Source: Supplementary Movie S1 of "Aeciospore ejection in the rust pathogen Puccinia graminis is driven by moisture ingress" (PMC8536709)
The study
The authors use electron microscopy, light microscopy, high-speed videography and mathematical modelling to study how aeciospores leave the cluster cups (aecia) that the fungus forms on the underside of leaves of its shrub host, Berberis vulgaris.

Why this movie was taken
It belongs to the part testing the influence of free water on aeciospores. In the related measurements, released spores were dried overnight over silica gel and then mounted in water or in glycerol; whether the filmed spore was prepared in the same way is not stated. The movie follows an aeciospore to which water is added. Single panel, colour transmitted-light view as far as can be judged, with no fluorescent marker described; the yellow-brown object is the spore. The fine line pattern over the image suggests a screen was filmed. No scale bar or clock. The supplement gives a duration of 7 s and 20 frames per second, but it is unclear whether this is real time; the file has 208 frames.

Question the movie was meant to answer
Does an aeciospore change after water is added, and if so, how?

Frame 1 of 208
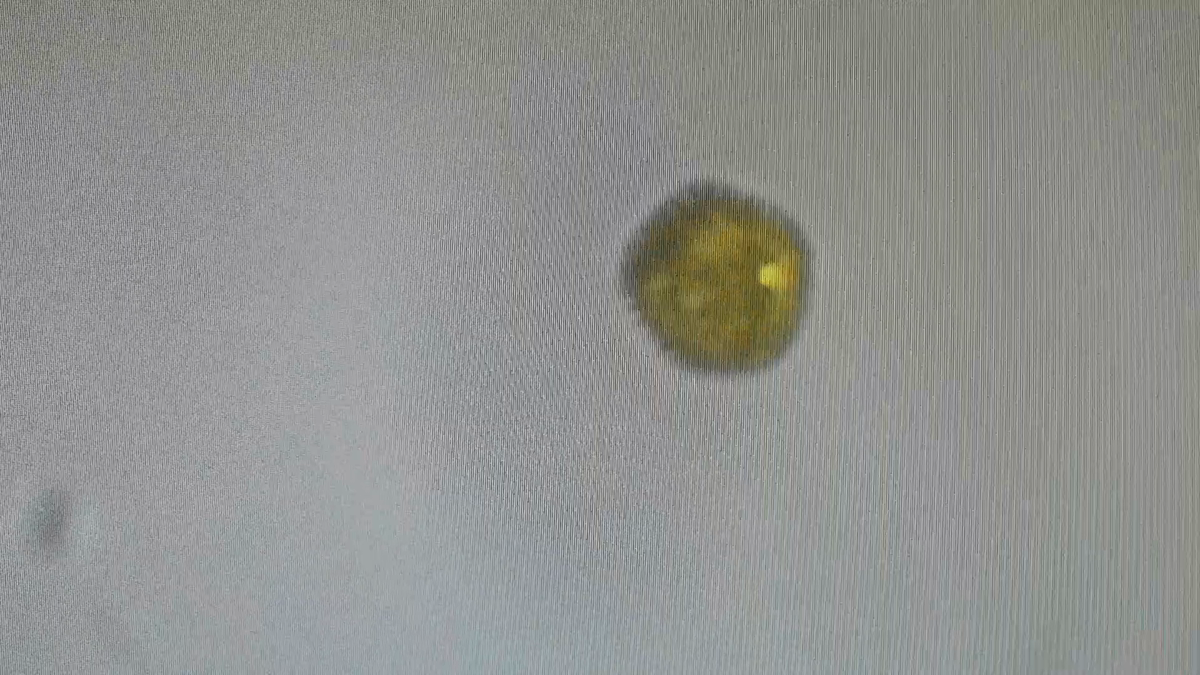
The filmed object is a single aeciospore of the stem rust fungus, a thick-walled cell that normally carries two haploid nuclei and stored lipid with carotenoid pigments. Aeciospores form in chains inside the cluster cup, where tight packing presses them into polyhedra. Once airborne they can infect the grass or cereal host, but not barberry. In rust fungi generally, ejection is attributed to hydration: spores take up water, turgor pushes their flattened faces outward, and neighbours spring apart as they round up. A free spore lets the experiment probe the cell's own response to water, without neighbours or the cup wall. Water could enter the protoplast by osmosis and also soak into the wall, so swelling, rounding or both are possible.

The spore is now intact and isolated, with pigmented contents filling it to a dark margin. It is already roughly round, but blunt corners and flatter stretches remain, probably a legacy of packing, of drying, or both. The mottling fits lipid-rich cytoplasm; the bright spot near one edge may be a refractile droplet or a thin wall region such as a germ pore, or just light focused by the spore. Whether water has reached the spore cannot be told, so this outline serves as the baseline.

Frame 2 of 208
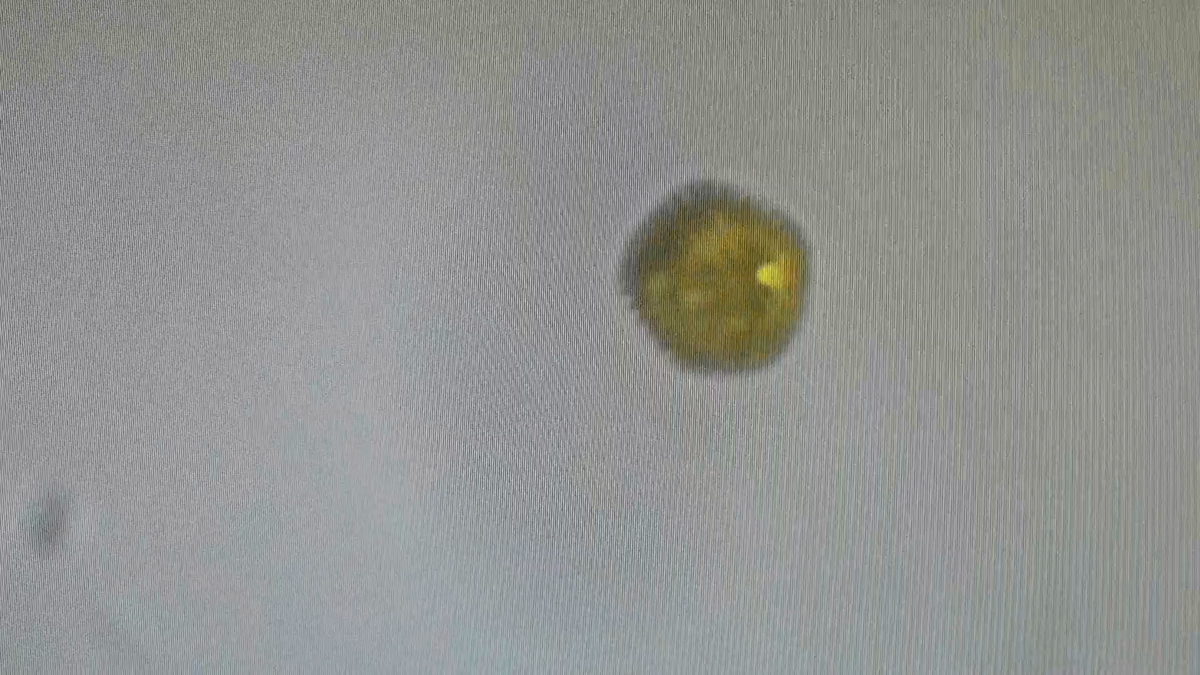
The spore does not visibly change over this single-frame step: it keeps the same size, the same blunt corners and flatter stretches, and its bright spot stays in place beside one edge. The slight differences in internal mottling are no larger than the shimmer from filming a screen, so they are not evidence that the cytoplasm is moving.

This is what the biology would predict even if water had already arrived. Swelling requires water to pass through a thick wall and the plasma membrane, and the wall must then yield to the rising turgor, which would probably take longer than one frame (about 0.05 s if playback is real time). The unchanged outline therefore cannot separate a dry spore from one that has just been wetted. It does show that the baseline shape is stable from frame to frame, so a later lasting expansion or loss of corners could be credited to the spore.

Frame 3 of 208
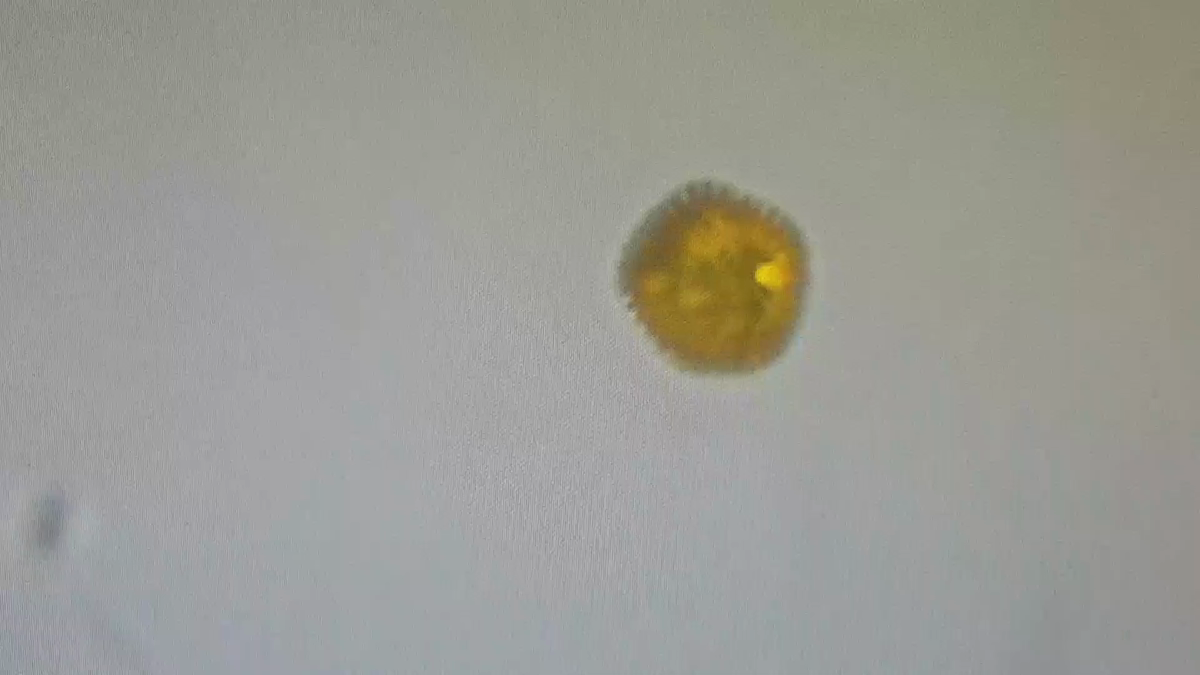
The spore has not measurably responded to water yet: its width, blunt corners and flatter stretches all match the baseline, and the refractile spot keeps its place near one edge. The contents look more strongly pigmented, but the screen's line pattern has faded and the colour balance has shifted with it, so this does not show carotenoid-bearing lipid being rearranged.

The clearer view does reveal the wall surface. Short, closely spaced projections fringe much of the margin, so the dark rim noted earlier is probably in part an ornamented outer wall rather than a smooth edge. Stem rust aeciospores are known to be warty, and the fringe fits this, although screen texture may exaggerate it. Such warts probably limit how closely neighbouring spores touch, and could let water spread between them. Here, swelling should be judged from the cell body beneath the fringe as well as from the outer outline.

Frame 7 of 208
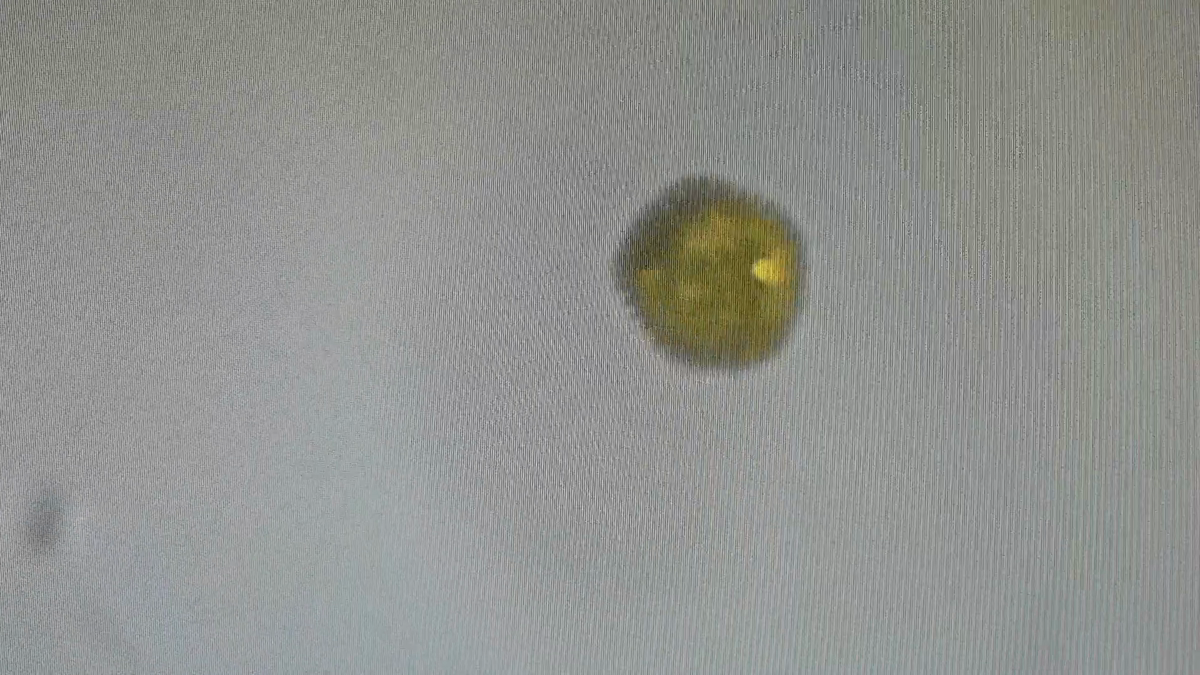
The spore still holds its pre-swelling shape: over four more frames (roughly 0.13 to 0.2 s if playback is real time), its width, blunt corners and flatter sides persist. Any water taken up so far has not visibly stretched or rounded the wall. The wall is probably stiff enough to keep its packed or dried form until more water enters, but water may simply not have arrived yet.

The spore is also not rolling, because the refractile spot keeps its position beside the same stretch of wall and the paler patches of cytoplasm keep their arrangement around it. The spore's tiny displacement is shared by the distant particle, so it gives no sign of a current pushing the cell. The contents look duller and the rim darker, but the background dims as the screen pattern returns, so neither carotenoid loss nor wall thickening can be inferred.

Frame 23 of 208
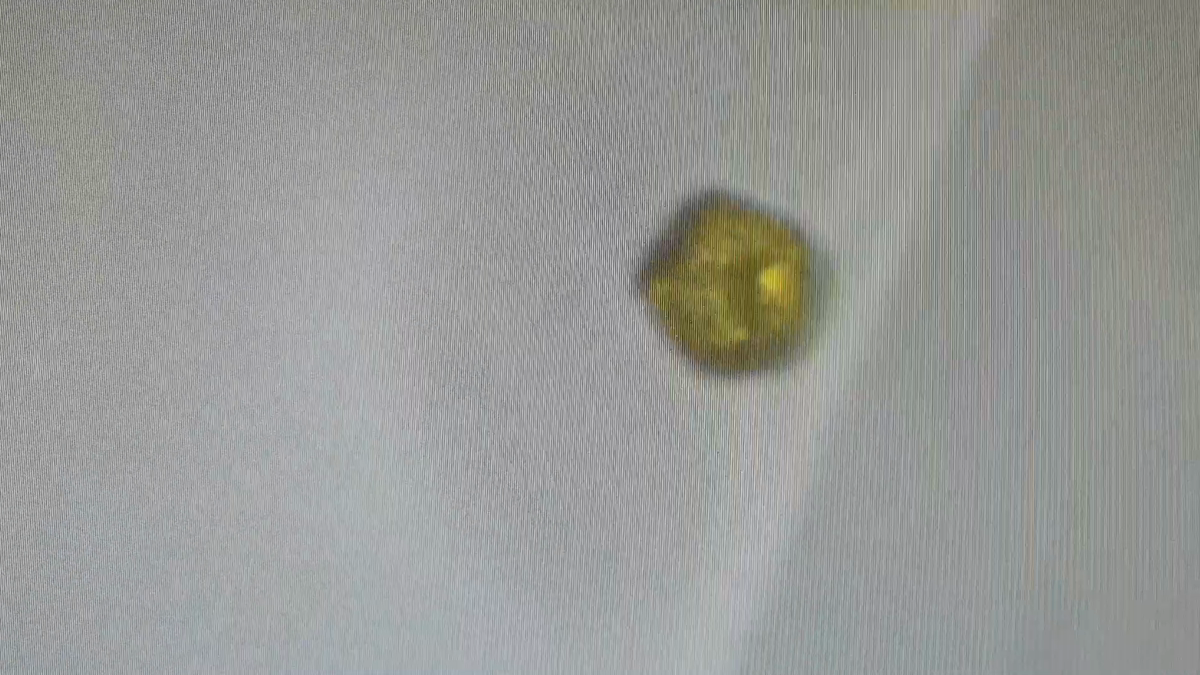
Water is probably just reaching the spore, which has not yet swelled. Its form, size and internal pattern held through frame 22; then, within a single frame (about 0.03 to 0.05 s if real time), a pale oblique boundary appeared beside it, best explained as the edge of the added water. If so, the earlier frames show the spore before wetting, and their stability reflects absent liquid rather than a slow response by the wall. No front is seen crossing the field, so it either swept in within one frame or part of its passage was not recorded.

The spore has been displaced toward the boundary by nearly a tenth of its diameter, and the distant particle has vanished in the same frame. Capillary pull or flow at the moving edge may have pushed or tilted the spore and carried the particle off. The overall span is about the same, yet one corner is more pointed and the pale cytoplasmic patches look rearranged. Tilting, focus or refraction at the water's edge could produce these differences; rising turgor should instead blunt the corners. Which side of the boundary is wet remains unclear.

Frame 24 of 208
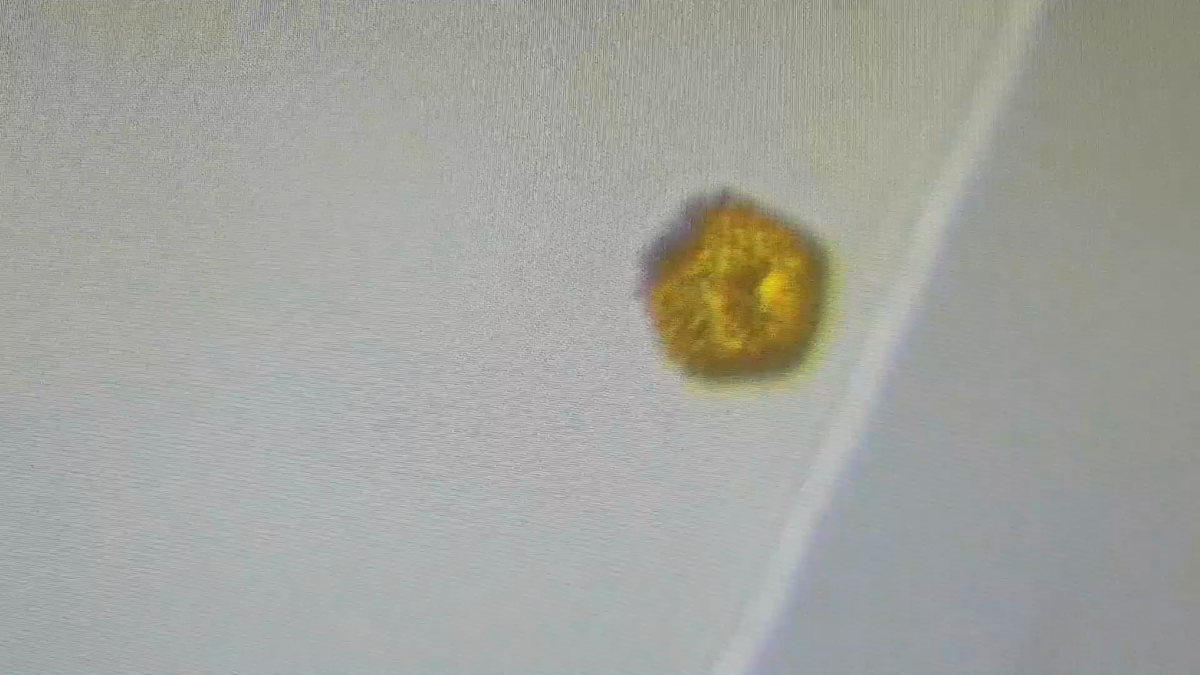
The spore has probably just been wetted, but it has not yet swelled. The boundary is now sharper and lies slightly farther from the spore than one frame ago. If it is the edge of the added water, the simplest reading is that the front swept past and left the spore on the wet side, which tentatively answers the question left open at frame 23. A water edge withdrawing from the spore would look similar, so the direction of motion alone is not proof.

The spore keeps its span and position, and its outline is clearly five-sided, with flat or slightly hollow faces between corners. Turgor has therefore not visibly pushed those faces outward. The refractile spot and pale streak also stay in place, so the altered pattern noted at frame 23 is not brief flicker; tilting or new refraction explains it better than moving cytoplasm. The stronger colour coincides with a screen-wide colour shift, so it says nothing about carotenoids.

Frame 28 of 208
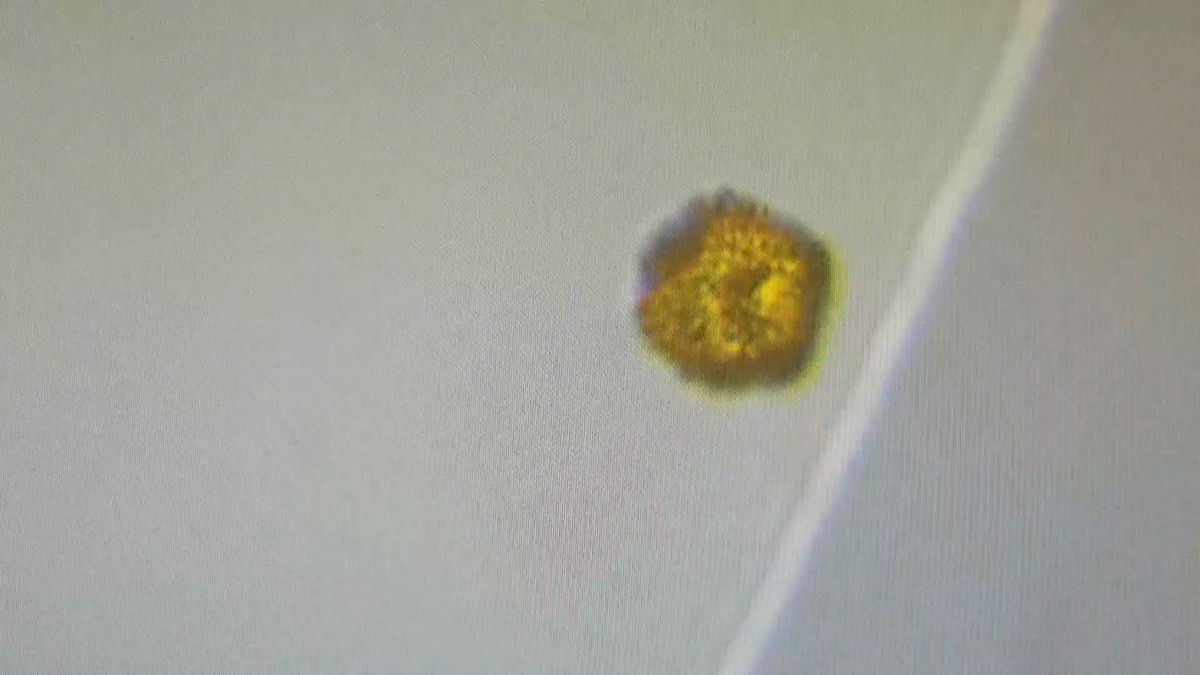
The spore is probably beginning to swell. Over four frames (about 0.13 to 0.2 s if real time), its lower margin and adjoining lower-side face move outward step by step while the top stays put, lengthening the body by roughly 5% and bowing the once nearly flat base. The face farthest from the water boundary still looks shaded and sunken, so rounding is uneven. Water entering the protoplast probably raises turgor, and flat or dented faces should flex outward before the whole wall must stretch; soaking of the wall itself could contribute.

The refractile spot and pale streak keep their arrangement, which argues against rolling, although a slight tilt or focus change could still mimic so small a gain. Surface granules, probably warts, look crisper, so focus has probably changed somewhat. The boundary has nearly halted with the spore still on the same side, supporting the idea that the spore is now in water.

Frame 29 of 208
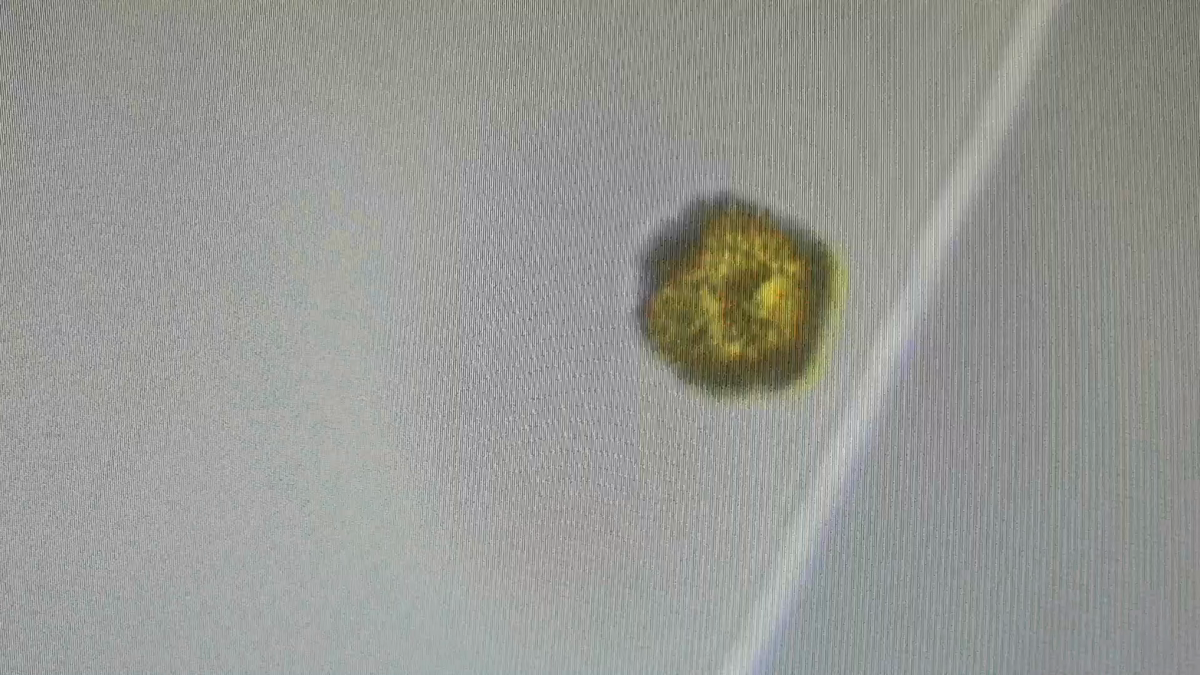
The spore probably keeps swelling slightly, but the gain in this single frame (about 0.03 to 0.05 s if playback is real time) is only about 1% of its diameter, close to the uncertainty of its soft margin. Its lower margin again moves out a little more than its top, continuing the trend of the last four frames. The refractile spot and pale streak keep their arrangement, so the spore is not rolling. The bowed base noted at frame 28 persists, which favours a lasting change of shape over flicker, but a maintained tilt or focus change would persist too.

The face farthest from the water boundary remains dark and sunken, and the corners beside it still stand out. If the spore is in water, turgor is not yet high enough to push this face outward; probably too little water has crossed the wall and membrane so far. The lower side looks slightly smoother, but the returning screen pattern blurs the warts there, so this is not evidence of rounding. The duller contents likewise do not indicate pigment loss.

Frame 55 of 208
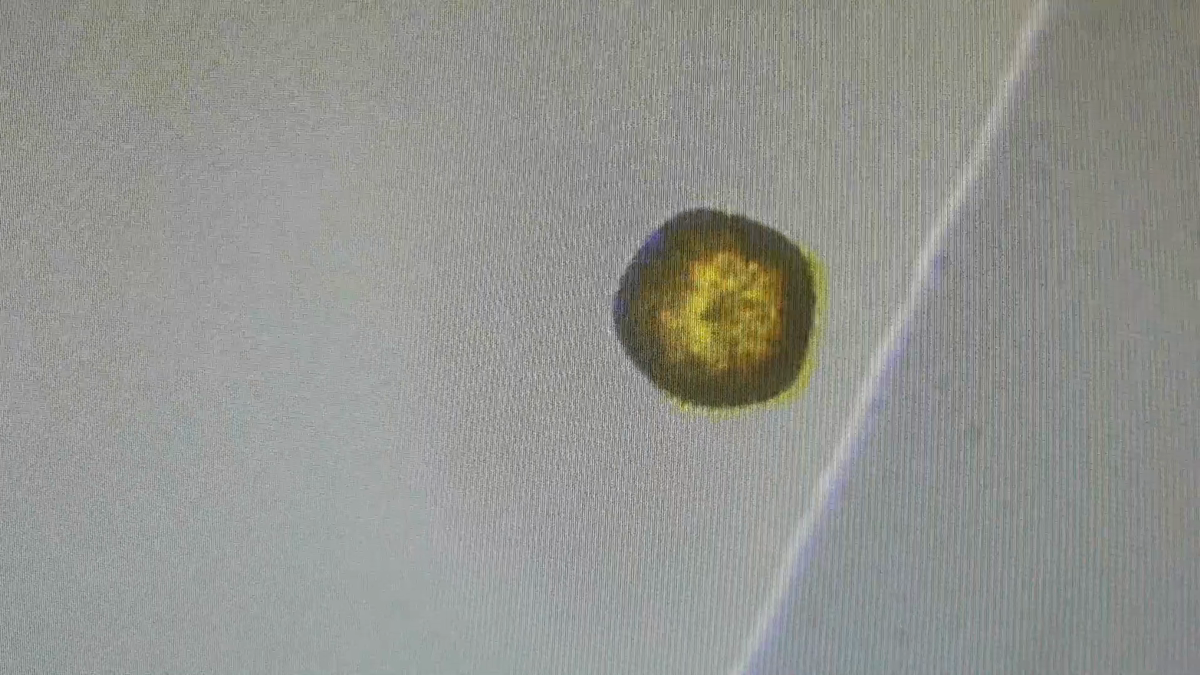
The spore is swelling. From frame 29 to 46 (about 0.6 to 0.85 s if real time), its diameter grows by roughly 5%, and the surface granules and pale patches spread slightly apart. The sharpness of the spore's margin and of the nearby boundary hardly changes meanwhile, so refocusing is a poor explanation. This supports the growth suspected at frame 28 and the view that the spore is in water: osmotic entry probably raises turgor, though soaking of the wall could contribute. The gain slows after about frame 33.

Between frames 46 and 51 the outline abruptly becomes smoother, rounder and about 4% smaller. Here a focus change is the stronger explanation, because the boundary line sharpens and specks appear beyond it just as the warts give way to a smooth, dark rim. The focal plane probably moved from the warty surface toward the spore's widest level, so the apparent shrinkage need not be water loss, and the changed mottling need not mean that lipid droplets moved.

This is why the outline at frame 55 is only about 1% wider than at frame 29: the two sizes were taken at different focal levels. The sunken face now looks filled out, but blunt corners and flatter stretches remain.

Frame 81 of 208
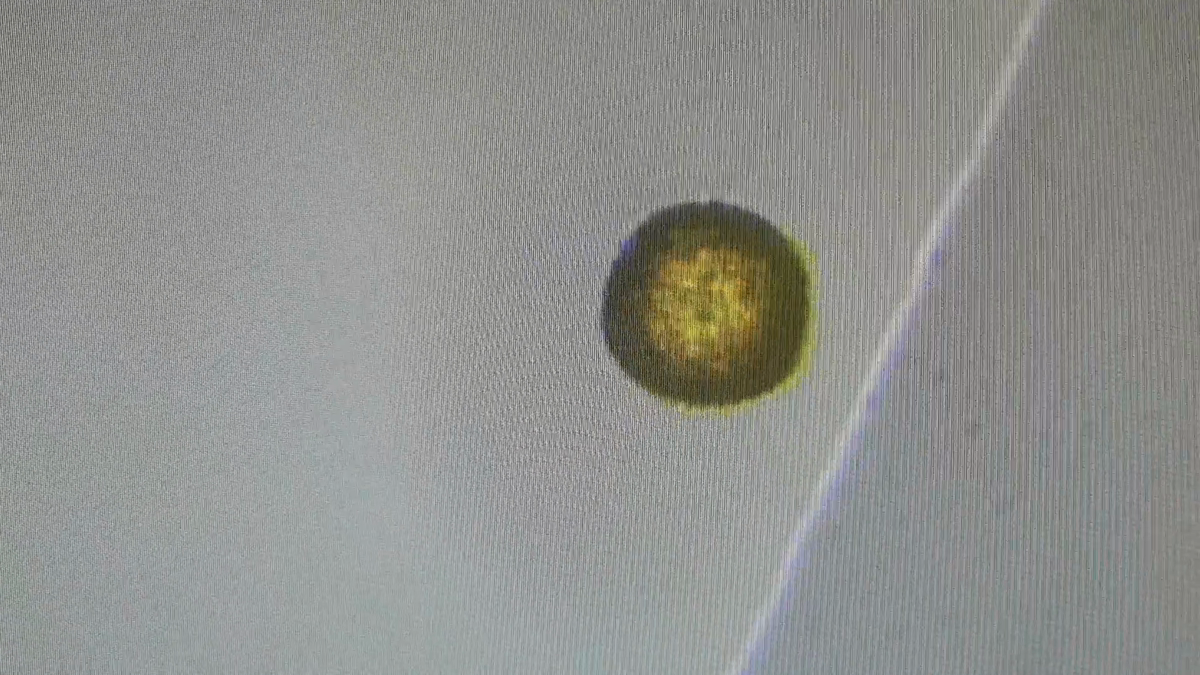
The spore is now rounding up and still swelling as it takes up water. From frame 55 to 81 (about 0.9 to 1.3 s if real time), its corners blunt and its flat faces bow outward step by step until the outline is nearly circular, while its diameter grows by roughly 4%. Osmotic water entry would raise turgor and push the flattened wall toward a sphere; soaking of the wall could make it more flexible.

Unlike the abrupt change before frame 55, this one is gradual, and the nearby boundary stays similarly sharp, so refocusing alone is a weaker explanation. The pigmented centre becomes more concentric and the dark rim broader, as expected if a rounder cell bends light more evenly; this need not mean wall thickening or lipid movement. The mottling changes enough that few individual grains can be followed, so a small tilt could still contribute.

